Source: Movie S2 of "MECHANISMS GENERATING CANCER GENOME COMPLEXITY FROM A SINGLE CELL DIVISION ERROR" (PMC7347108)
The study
The authors induce chromosome bridges (DNA that still links two daughter cells after division) in cultured human cells. They follow the bridges by live imaging and sequence single cells to study the consequences for the genome.

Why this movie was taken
It is part of a test of whether cell migration and bridge extension matter for what happens to a bridge. RPE-1 cells (telomerase-immortalized human line) were plated on rectangular fibronectin micropatterns that confine them: "short" (20 x 100 µm, this movie) or "long" (20 x 300 µm, companion movie). The cells express GFP-BAF (barrier-to-autointegration factor), used as a sensitive reporter of chromosome bridges; it is shown in a single greyscale panel that appears inverted (darker = more signal). The pattern borders are not drawn. Widefield, 20x objective. The printed clock gives relative time in hours, 00.0 to 16.0, over 97 frames (about 10 min apart). No scale bar is visible in the frames supplied; how the bridge was induced in this cell is not stated.

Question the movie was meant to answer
How do a pair of daughter cells and the bridge between them behave over time when confined to a short pattern?

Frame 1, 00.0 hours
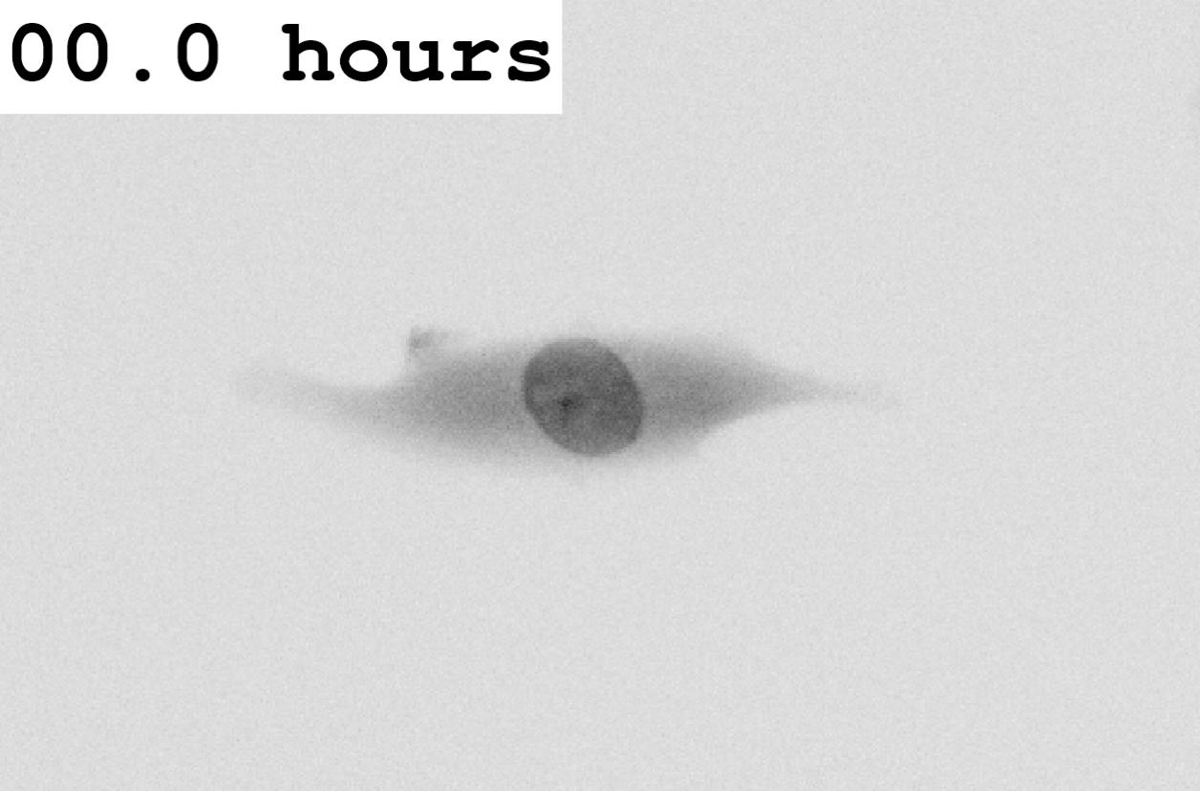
A single RPE-1 cell is in interphase, before the division that will produce the daughter pair. It has one smooth, oval nucleus and no sister or bridge. The cell is stretched into a spindle tapering at both ends, as expected if it adheres only to the narrow fibronectin strip and its actin cytoskeleton aligns with the strip's long axis.

BAF is a small DNA-binding protein that also binds LEM-domain proteins of the inner nuclear membrane and lamin A. Here GFP-BAF fills the nucleus, slightly enriched at its rim, with a weaker cytoplasmic pool. The intact outline and strong contrast with the cytoplasm fit a closed envelope. The small dense focus inside, with a faint line running from it, is probably an envelope fold or a local BAF accumulation; one frame cannot distinguish these.

From other work, BAF is released from chromatin in mitosis, then coats the chromosomes at mitotic exit and helps a single envelope form around them. It also coats DNA caught between daughters, hence its use as a bridge reporter. Daughters normally crawl apart and stretch such a bridge. The 100 µm strip limits that separation, so the experiment asks whether a bridge survives when the cells cannot pull it far.

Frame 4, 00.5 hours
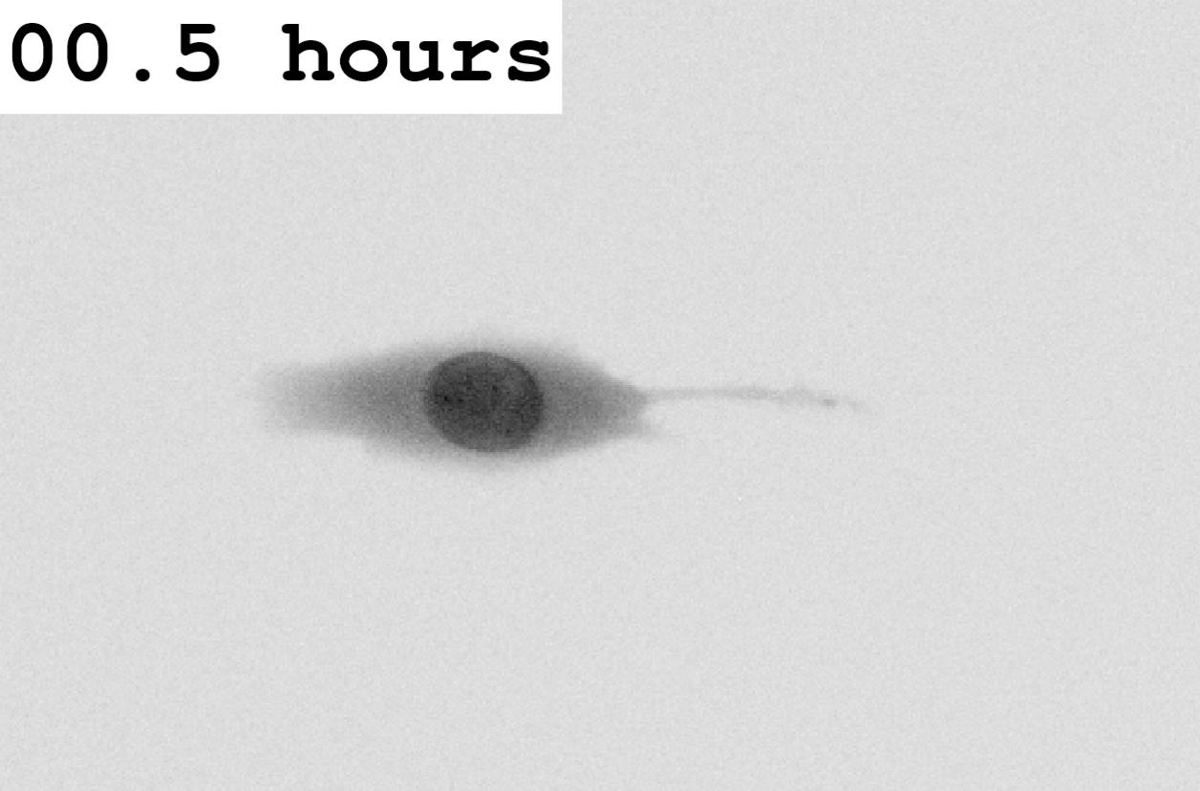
The cell is pulling its body together, probably preparing to enter mitosis. The nucleus first shifted toward one end, which fanned out and advanced slightly, while the opposite arm thinned as in ordinary migration. By 0.5 hours, however, the broad end has also drawn back and the thinned arm has become a fine strand still reaching along the strip. Retraction from both sides fits early mitotic rounding, in which adhesions disassemble and cortical actomyosin tightens, better than crawling alone, though a pause in migration could look similar.

The nucleus has become more compact and its GFP-BAF signal denser, probably because cell and nucleus are becoming thicker and less flattened. Its sharp edge indicates that the envelope has not broken down. The original focus and line did not persist as the nucleus changed shape, which favours a transient fold.

The strand is not a chromosome bridge: it formed from the cell's own tapering arm, ends without a partner nucleus, and probably carries cytoplasmic BAF.

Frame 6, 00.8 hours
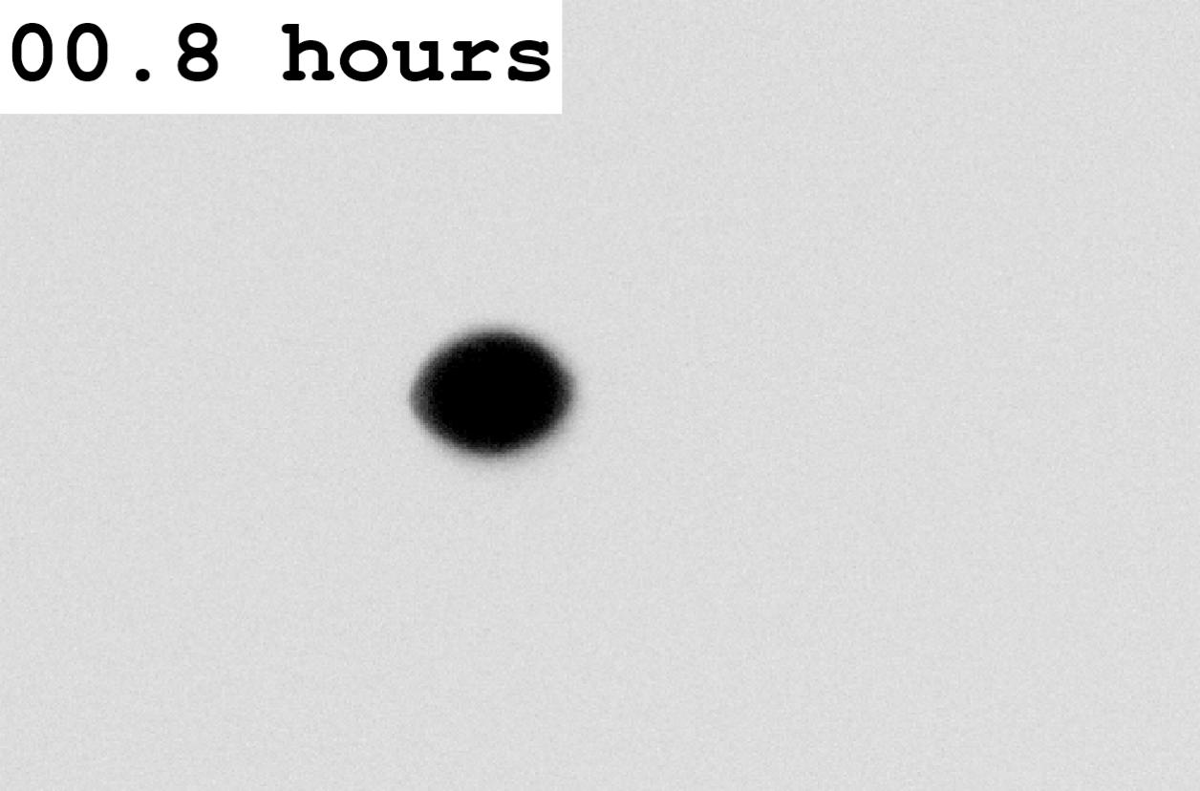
The cell has rounded up and has almost certainly entered mitosis, which settles the earlier choice between rounding and a pause in migration. Within about 10 minutes both arms shortened to stubs, and by 0.8 hours the cell is a compact oval, still slightly longer along the strip. The fine strand was drawn in as well, or became too faint to see, confirming that it was a cell arm. Adhesion disassembly and cortical actomyosin tension probably drive this, giving the spindle room.

At 0.7 hours the smooth nucleus had become a dense, ragged mass across the cell's middle, probably condensing chromatin with its envelope deforming or already breaking down. GFP-BAF now looks equally strong everywhere, as expected if breakdown and VRK1 phosphorylation (known from other work) release it into the cytoplasm. However, the thicker cell saturates the display, so chromosomes could be hidden and the mitotic stage cannot be read. The sudden signal rise is probably thickness, not new protein. Dying cells also round up; division would exclude that.

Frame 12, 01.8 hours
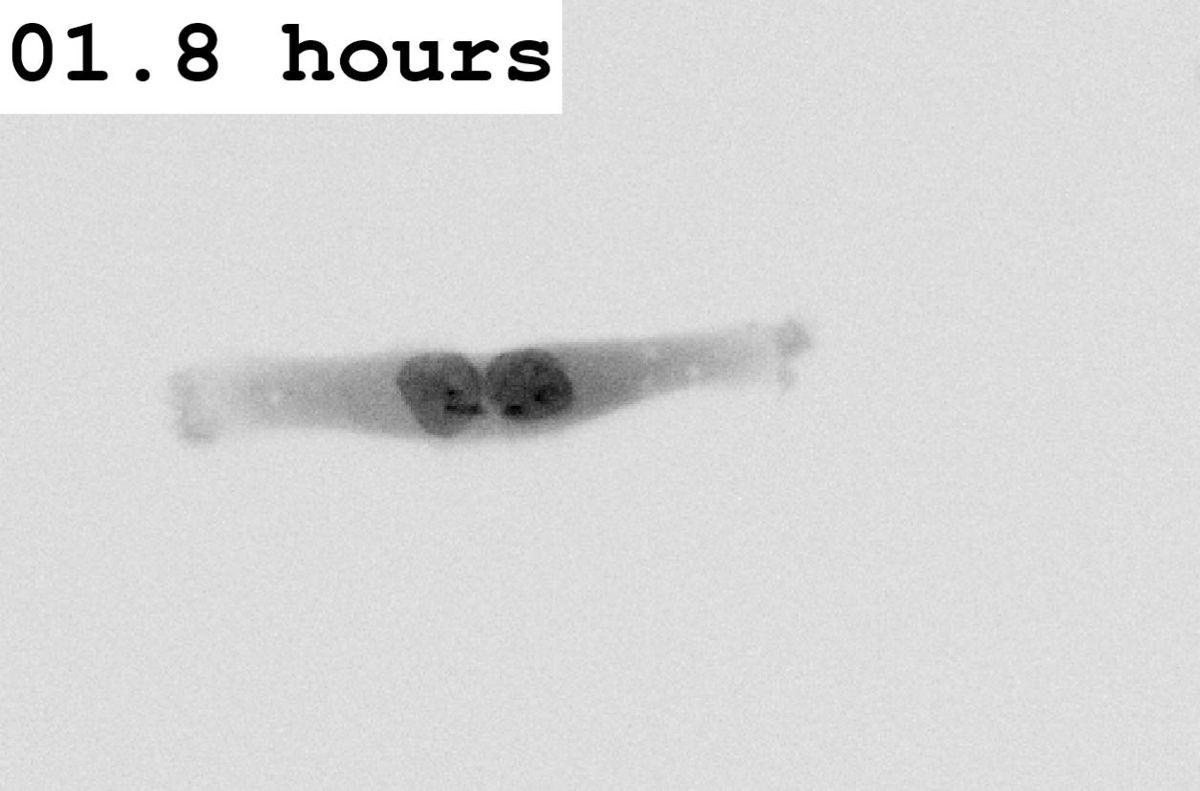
The cell has divided its chromosomes and rebuilt two nuclei, ruling out death as the cause of rounding. A furrow indented it by 1.0 hours. By 1.2 hours GFP-BAF coated two compact chromatin masses, as expected when BAF is dephosphorylated and rebinds DNA at mitotic exit. The nuclei then enlarged and rounded, one lagging by roughly 20 minutes, probably through nuclear import, chromatin decondensation and flattening.

The daughters re-spread in opposite directions, with a brief retraction at 1.5 hours. Both outer ends are blunt, ruffling and still advancing, yet the nuclei remain almost touching.

Dense BAF foci persist low in both nuclei, some facing each other across the cleft. They could mark the bases of a short bridge, and a faint link appeared at 1.2 hours, but no continuous strand is resolved now. Residual BAF-rich envelope patches are an alternative. The smooth shared outline hides any cell boundary, so furrow regression into one binucleate cell remains possible.

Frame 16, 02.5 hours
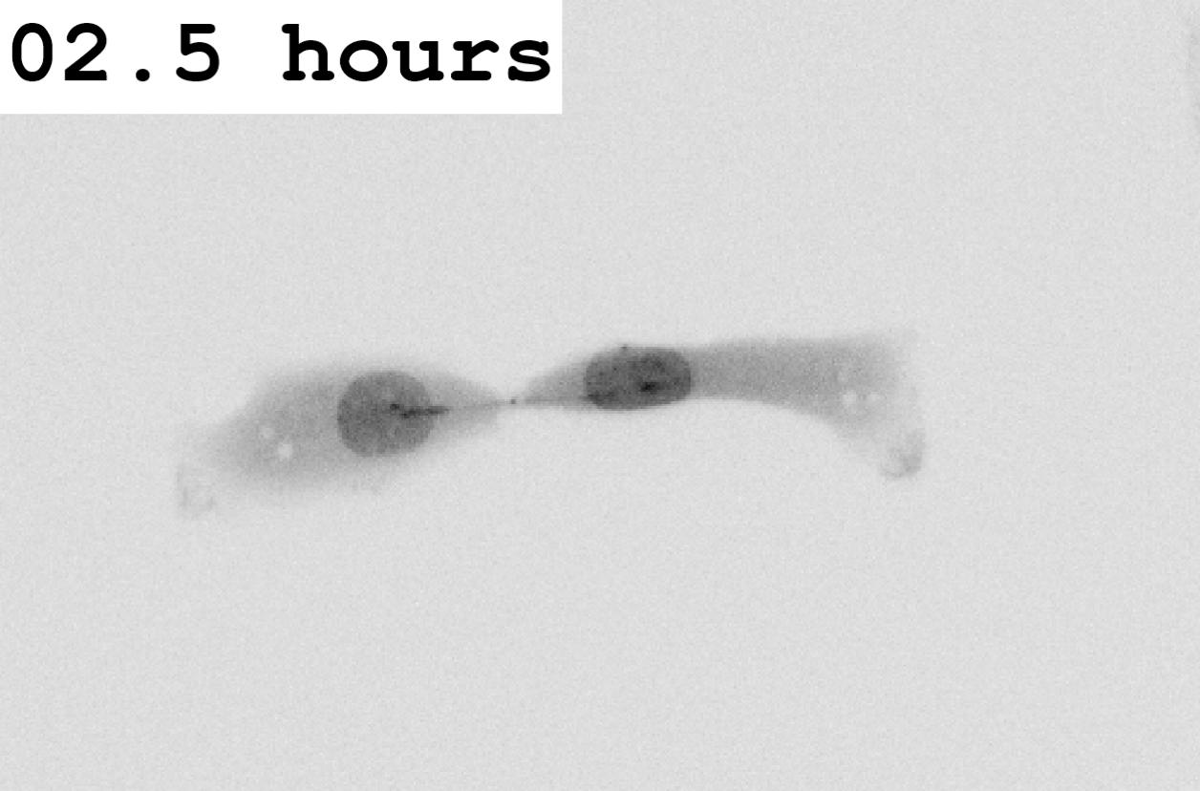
The daughters are now pulling apart and stretching a chromosome bridge between them. This resolves the foci noted earlier: at 2.3 hours, GFP-BAF formed a thin line joining them across the cleft, so they mark the bridge's bases rather than leftover envelope patches. The thick BAF-rich rod at one nucleus now projects beyond its rim and tapers into the strand, probably because less-extended chromatin remains at the base.

Furrow regression is now unlikely, since the shared body narrowed into two cells joined by a fine neck. A dot in the neck may be the midbody or a bead on the bridge; whether abscission has happened cannot be read.

One outer end stopped advancing by about 2.0 hours and the other by about 2.2 hours. The nuclei then separated faster, so the cells are probably now bringing their bodies toward anchored ends, likely by actomyosin contraction. One nucleus has elongated toward the bridge, from bridge tension or squeezing by its narrow cell.

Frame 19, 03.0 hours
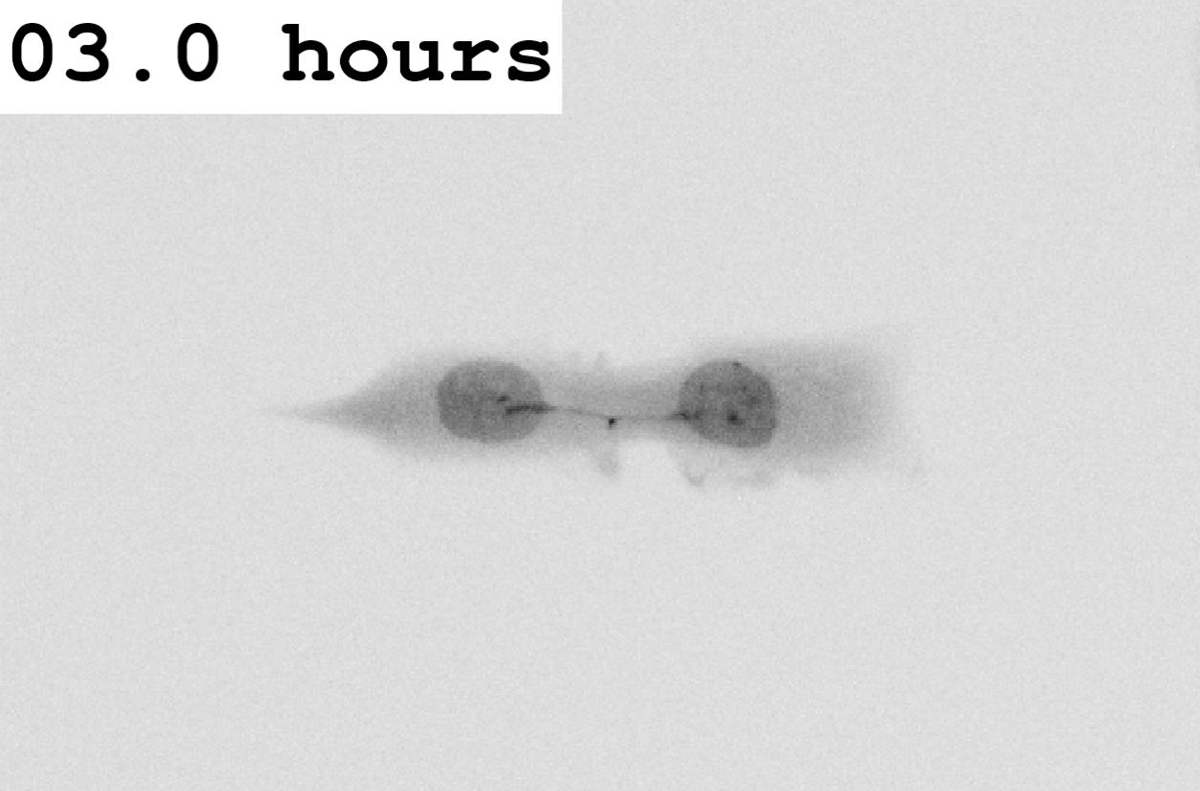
The short strip now appears to be turning the pair around: bridge extension has stopped and partly reversed. The nuclei moved farther apart until about 2.7 hours, held that spacing, then came closer than at 2.5 hours. Both outer ends had formed ruffled edges without advancing, probably at the strip's limits. One daughter then reversed: its outer end narrowed into a retracting tail and its nucleus moved toward its sister, fastest after 2.8 hours. The sister kept its broad outer end while its nucleus slowed.

The bridge survives, with a GFP-BAF strand still linking both bases. It bends at the dot, first to one side and then the other, suggesting slack or a sideways tug where the dot is tethered. The dot is denser, but midbody and chromatin bead remain possible.

Both cells spread back into the neck with small ruffles, again hiding their boundary. The elongated nucleus rounded while the bridge was still lengthening, favouring squeezing over bridge tension as the cause of its earlier shape.

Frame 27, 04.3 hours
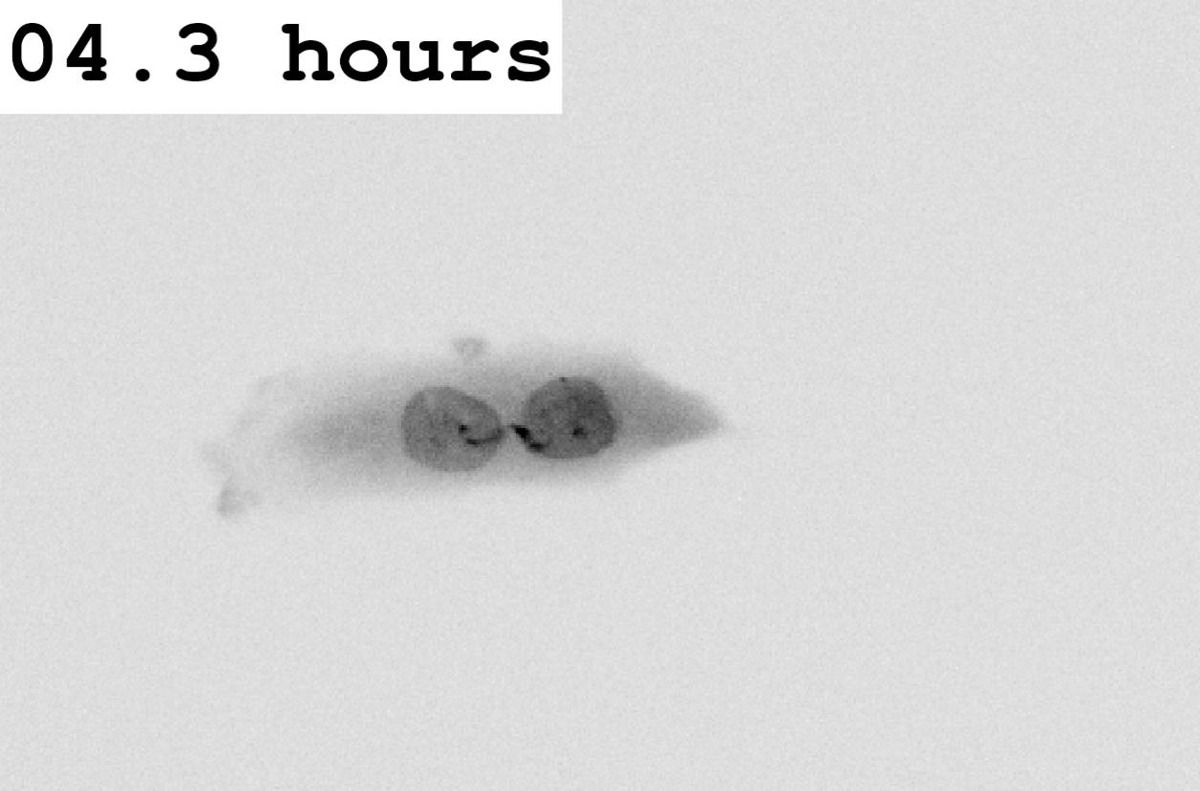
The confined daughters are taking turns retracting, so the bridge is repeatedly slackened and partly re-stretched rather than steadily pulled. The daughter that had reversed brought its nucleus to about half the earlier separation by 3.5 hours, then put out a new ruffling front at its outer end and moved back, lengthening the bridge until about 4.0 hours. Its sister's blunt end ruffled in place until 3.8 hours, supporting a strip limit there. By 4.2 hours the sister had pulled in this end, and it then closed rapidly on the first daughter, probably through rear adhesion release and actomyosin contraction.

The bridge apparently survives. The strand was continuous at 4.2 hours; now the nuclei nearly touch, with one base curled inside its nucleus and the other kinked, as expected of slack chromatin. The dot has become a denser, elongated clump that moves with the strand beside the sister's nucleus, favouring bunched bridge chromatin over a midbody. Extra BAF binding to DNA exposed by envelope rupture could also darken it.

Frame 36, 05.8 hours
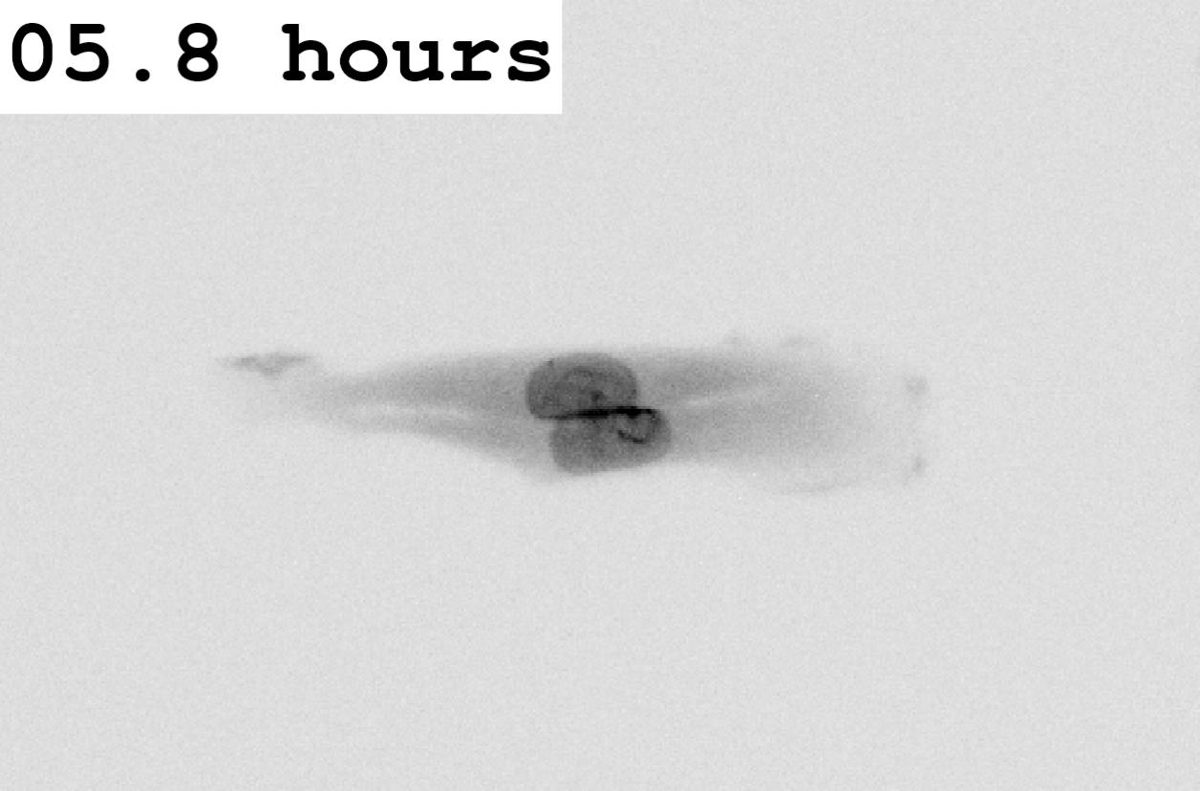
The confined daughters have stopped opposing each other and are sliding past one another, so their bridge is folded rather than stretched. Until 5.0 hours the nuclei stayed close, with a short, continuous GFP-BAF strand running through the clump. The sister meanwhile sent a thin, flared arm back to its own end of the strip by 5.3 hours, and apparently a second one past the first daughter to the opposite end. The first daughter then reversed again: its nucleus moved quickly alongside its sister's and slightly past it by 5.8 hours. A broad ruffling front now leads in that direction, while its opposite end has narrowed.

Pale seams on both sides of the nuclei indicate two cell bodies lying side by side, further weakening furrow regression; abscission remains unresolved.

The nuclei flatten against each other, probably squeezed by the narrow strip. Between them the bridge forms a long, dense rod, then appears to hook back into the first daughter's nucleus. It has apparently survived, its clump probably drawn out as the nuclei passed. Overlapping nuclei may add to its density, so extra BAF binding cannot be inferred.

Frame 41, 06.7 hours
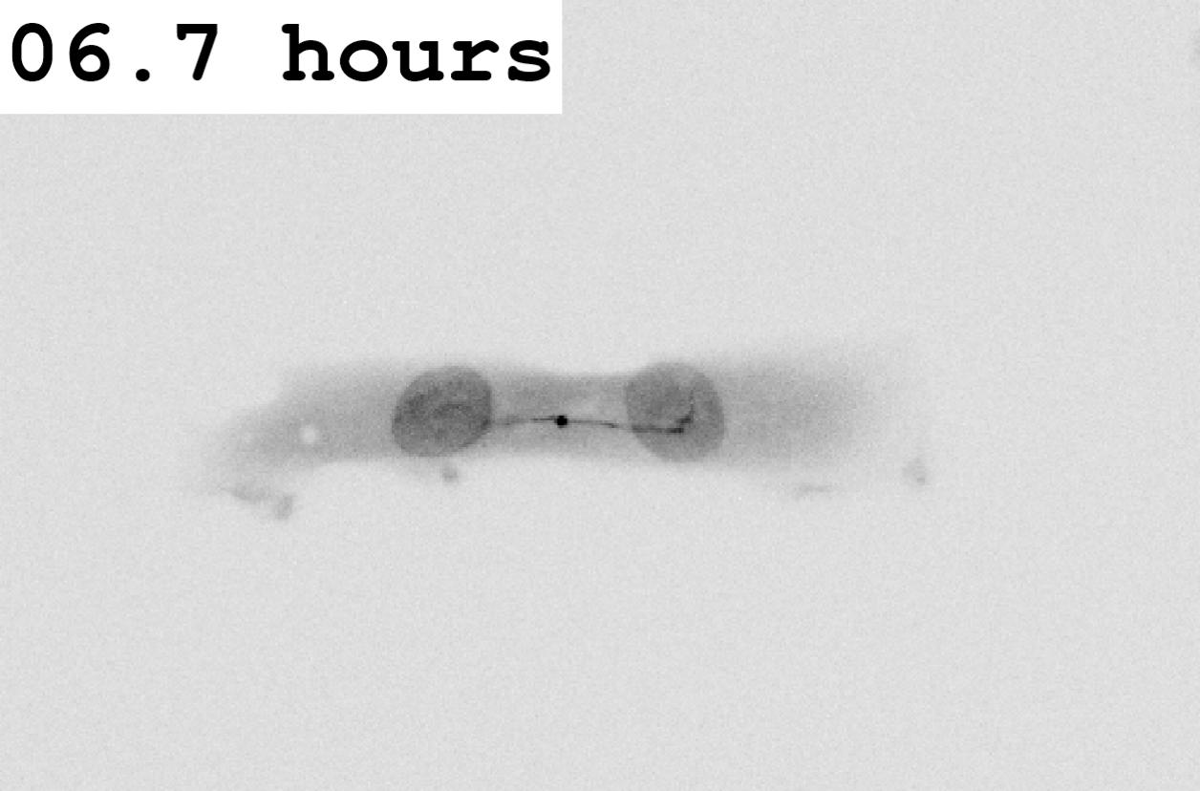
The daughters have slid past each other and are now pulling apart again, apparently with their ends of the strip exchanged, so the bridge is being unfolded and re-stretched. Separation was fastest until about 6.2 hours, then slowed. The first daughter's nucleus soon stalled behind a stationary front, while the sister's kept moving the other way after its flared arm broadened into a blunt, ruffling front. Both fronts probably met the strip's limits, and the sister's has begun to narrow and fray by 6.7 hours. A pale round inclusion there could be a macropinosome formed by ruffling.

The bridge survives the exchange: a thin GFP-BAF strand crosses the narrowing waist to a hooked base over the first daughter's nucleus. A slight bend at the dot argues against high tension. The dot re-emerged round and compact midway, reopening the midbody possibility; the earlier rod was probably partly dot and strand lying in the seam. Both nuclei rounded once apart, supporting mutual squeezing as the cause of their flattening.

